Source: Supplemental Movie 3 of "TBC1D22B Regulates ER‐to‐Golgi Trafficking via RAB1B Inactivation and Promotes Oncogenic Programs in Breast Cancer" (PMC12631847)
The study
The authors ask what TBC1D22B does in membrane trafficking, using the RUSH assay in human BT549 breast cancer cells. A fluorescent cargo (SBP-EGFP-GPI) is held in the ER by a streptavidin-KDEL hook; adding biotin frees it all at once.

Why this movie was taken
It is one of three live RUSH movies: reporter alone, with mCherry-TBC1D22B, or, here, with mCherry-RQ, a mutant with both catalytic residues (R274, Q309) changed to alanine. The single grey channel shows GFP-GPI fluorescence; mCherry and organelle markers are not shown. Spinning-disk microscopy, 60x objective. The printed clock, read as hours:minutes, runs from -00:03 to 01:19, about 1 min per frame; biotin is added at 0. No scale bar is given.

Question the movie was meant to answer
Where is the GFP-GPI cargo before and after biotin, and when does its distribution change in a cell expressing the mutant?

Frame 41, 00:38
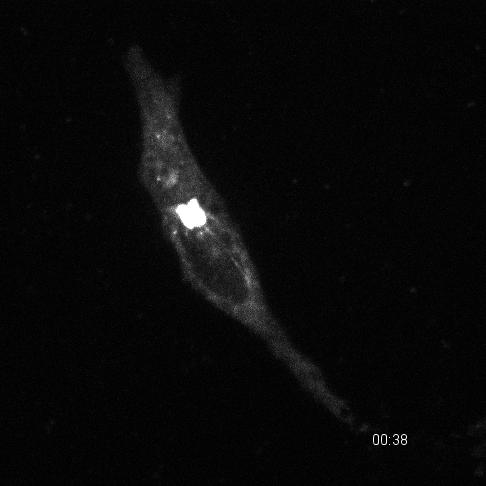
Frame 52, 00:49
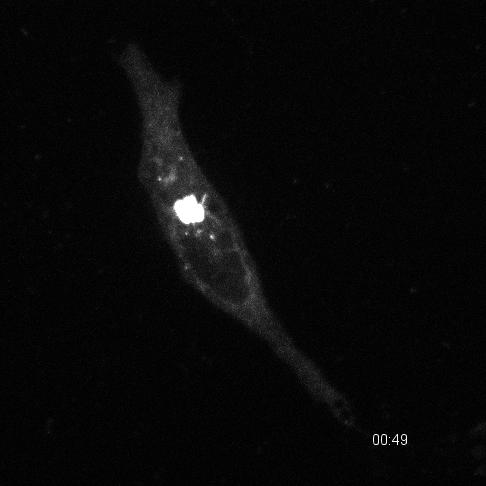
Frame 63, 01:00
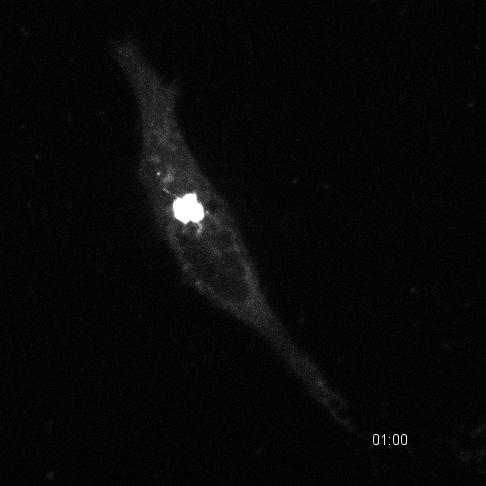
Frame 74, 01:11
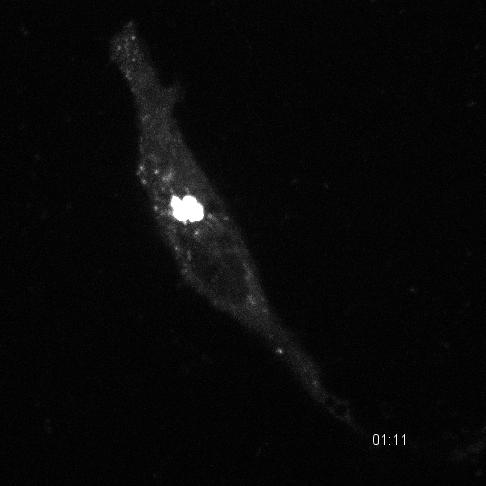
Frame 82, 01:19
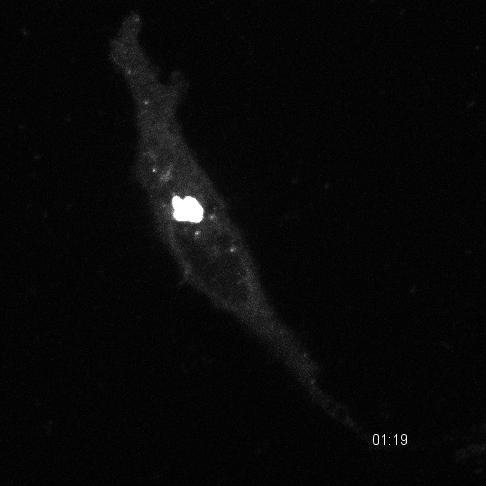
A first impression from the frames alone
Peripheral carriers appear in one late, short burst, not as a steady stream. The Golgi fills by about 27 minutes, yet peripheral puncta stay few for some 40 minutes. They then become numerous at about 69 to 72 minutes and are sparse again by 79, while the Golgi stays saturated (seen). A GPI cargo wave normally leaves the Golgi over tens of minutes through many carriers (established). A brief pulse from a full Golgi suggests that a gate on carrier release opened and closed, such as fission, a Rab cycle or a Golgi signalling threshold (inference). An endocytic pulse, a small focus change toward the cell cortex, or carriers too dim to see earlier could also explain it.

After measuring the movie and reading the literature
Late wave of cargo carriers leaving the Golgi
In the one mutant cell filmed, a roughly ten-minute wave of small bright dots appeared about 45 minutes after the released cargo filled the Golgi, and one of two control cells shows a similar wave earlier that also ends while the Golgi is still full, so this looks like a late ordinary delivery wave and not a special gate.

What cannot be tested comes first: no surface label, no fast tracking, a clipped Golgi, one plane, and one RQ cell. The cause of the event and the role of the mutant are therefore open.

What is seen is solid. The Golgi fills by about 27 min. Bright puncta stay few until about 67 min, then rise from 4-8 to 28 per frame at about 71 min and fall to 10 at 79 min. Bright spots alone go from 8-14 to 35 to 12. Planted spots of moderate brightness are found in earlier frames too, dim ones mostly are not. Specks on the glass show no focus change, with a known focus change as positive control. Some puncta were present before, and by contrast the end is not fully back to baseline.

The likely meaning is a late wave of post-Golgi carriers. Tubules extend from the Golgi just before, and the margin brightens and stays bright. But that margin change is strongest at a tip that is also extending, so spreading may contribute.

The first reader argued that a brief pulse from a full Golgi suggests a gate. The control movie weakens this: in 1 of 2 control cells puncta go from 3-9 to 14-21 and back to 0-8 per frame while its Golgi remains partly saturated. The second control cell shows no clear wave as its margin fills, so a visible wave is not universal even without the mutant. Movie 2 ends too soon.

Several measurements do not fit a simple 'same as control'. The control wave is dimmer and longer; both control margins then fill much more and both Golgis lose saturation, while in the RQ cell the margin goes flat after a small rise. That leaves room for a partial pulse followed by a pause, but only about five minutes of film follow. At 120 min, 0 of 64 stable RQ cells keep most cargo in the Golgi, so a lasting stop is unlikely in such cells.

The lag is about 45 min in this cell against 20-25 min in two control cells. The paper reports delayed post-Golgi traffic for RQ, with differences that lose significance after stratification. Figures 3, 4 and 5 plot Golgi fraction and skip this time. Secretion waves after RUSH are known (PMC6605799), as are variable lags before Golgi exit (PMC9861033). What is new is only the timing and width in one cell. Delayed carrier wave about 75%, gate about 8%.

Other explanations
1. Release gate that opens and closes (fission, Rab cycle, signalling threshold): about 8%. For: counts fall and the margin goes flat with the Golgi saturated. Against: the control upper-cell wave also ends with a saturated Golgi; the film stops about 5 min later; clipping. Nothing measures fission, Rab or signalling.
2. Cell spreading or ruffling brings puncta into view or moves the margin: about 10%, or a contributor. For: the margin change is strongest at the extending tip and small elsewhere. Against: puncta also rise along the body and lower process. Labelling and spreading cannot be separated in one channel.
3. Endocytic pulse: about 5%. For: the control lower cell gains puncta late (f57-74) after its Golgi loses saturation, probably endosomes. Against: there was little surface signal to take up before the wave. Not tested by surface label.
4. Focus, drift, splice: about 1%; speck, registration and background checks, with a positive control for focus.
5. Earlier carriers too dim: about 1% as the full cause; amplitude-30 recall is poor, but bright spots truly increase.

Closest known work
Nearest: PMC6605799 (opened, passages): RUSH gives a 'wave of secretion' of many cargos, GPI proteins included; CD59 carriers seen leaving the Golgi 30 min after biotin. Same: synchronised post-Golgi wave. Differs: HeLa, earlier, no RQ mutant, and I found no count of wave width. 
PMC9861033 (opened, passages): Golgi exit has a flat lag of variable length, then decay; VSVG, procollagen and albumin, not RUSH.
PMC13408501 (opened, passages): GPI-AP RUSH, Golgi maximum near 10 min and exit near 30 min, tubules and Golgi-associated recycling endosomes; different cells and treatment.
Not opened, listing only: PMC6070338 (PKD and carriers), PMC12767008 (Src/FAK and Golgi export).
Left as new: only the timing and width of the wave in one BT549 RQ cell.

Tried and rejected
First low absolute threshold counted ER texture and noise (over 200 spots early), dropped. Half-height width in the main movie failed because ER texture formed the maximum, so its width is read from frame counts. Fixed bands inside and outside the old outline did not separate spreading from labelling. Tracking not tried: 1 min frames. Golgi loss cannot be measured (clipped at 255). Searches for pulsed constitutive export or overload triggers returned no counted carrier pulse among the listed results.

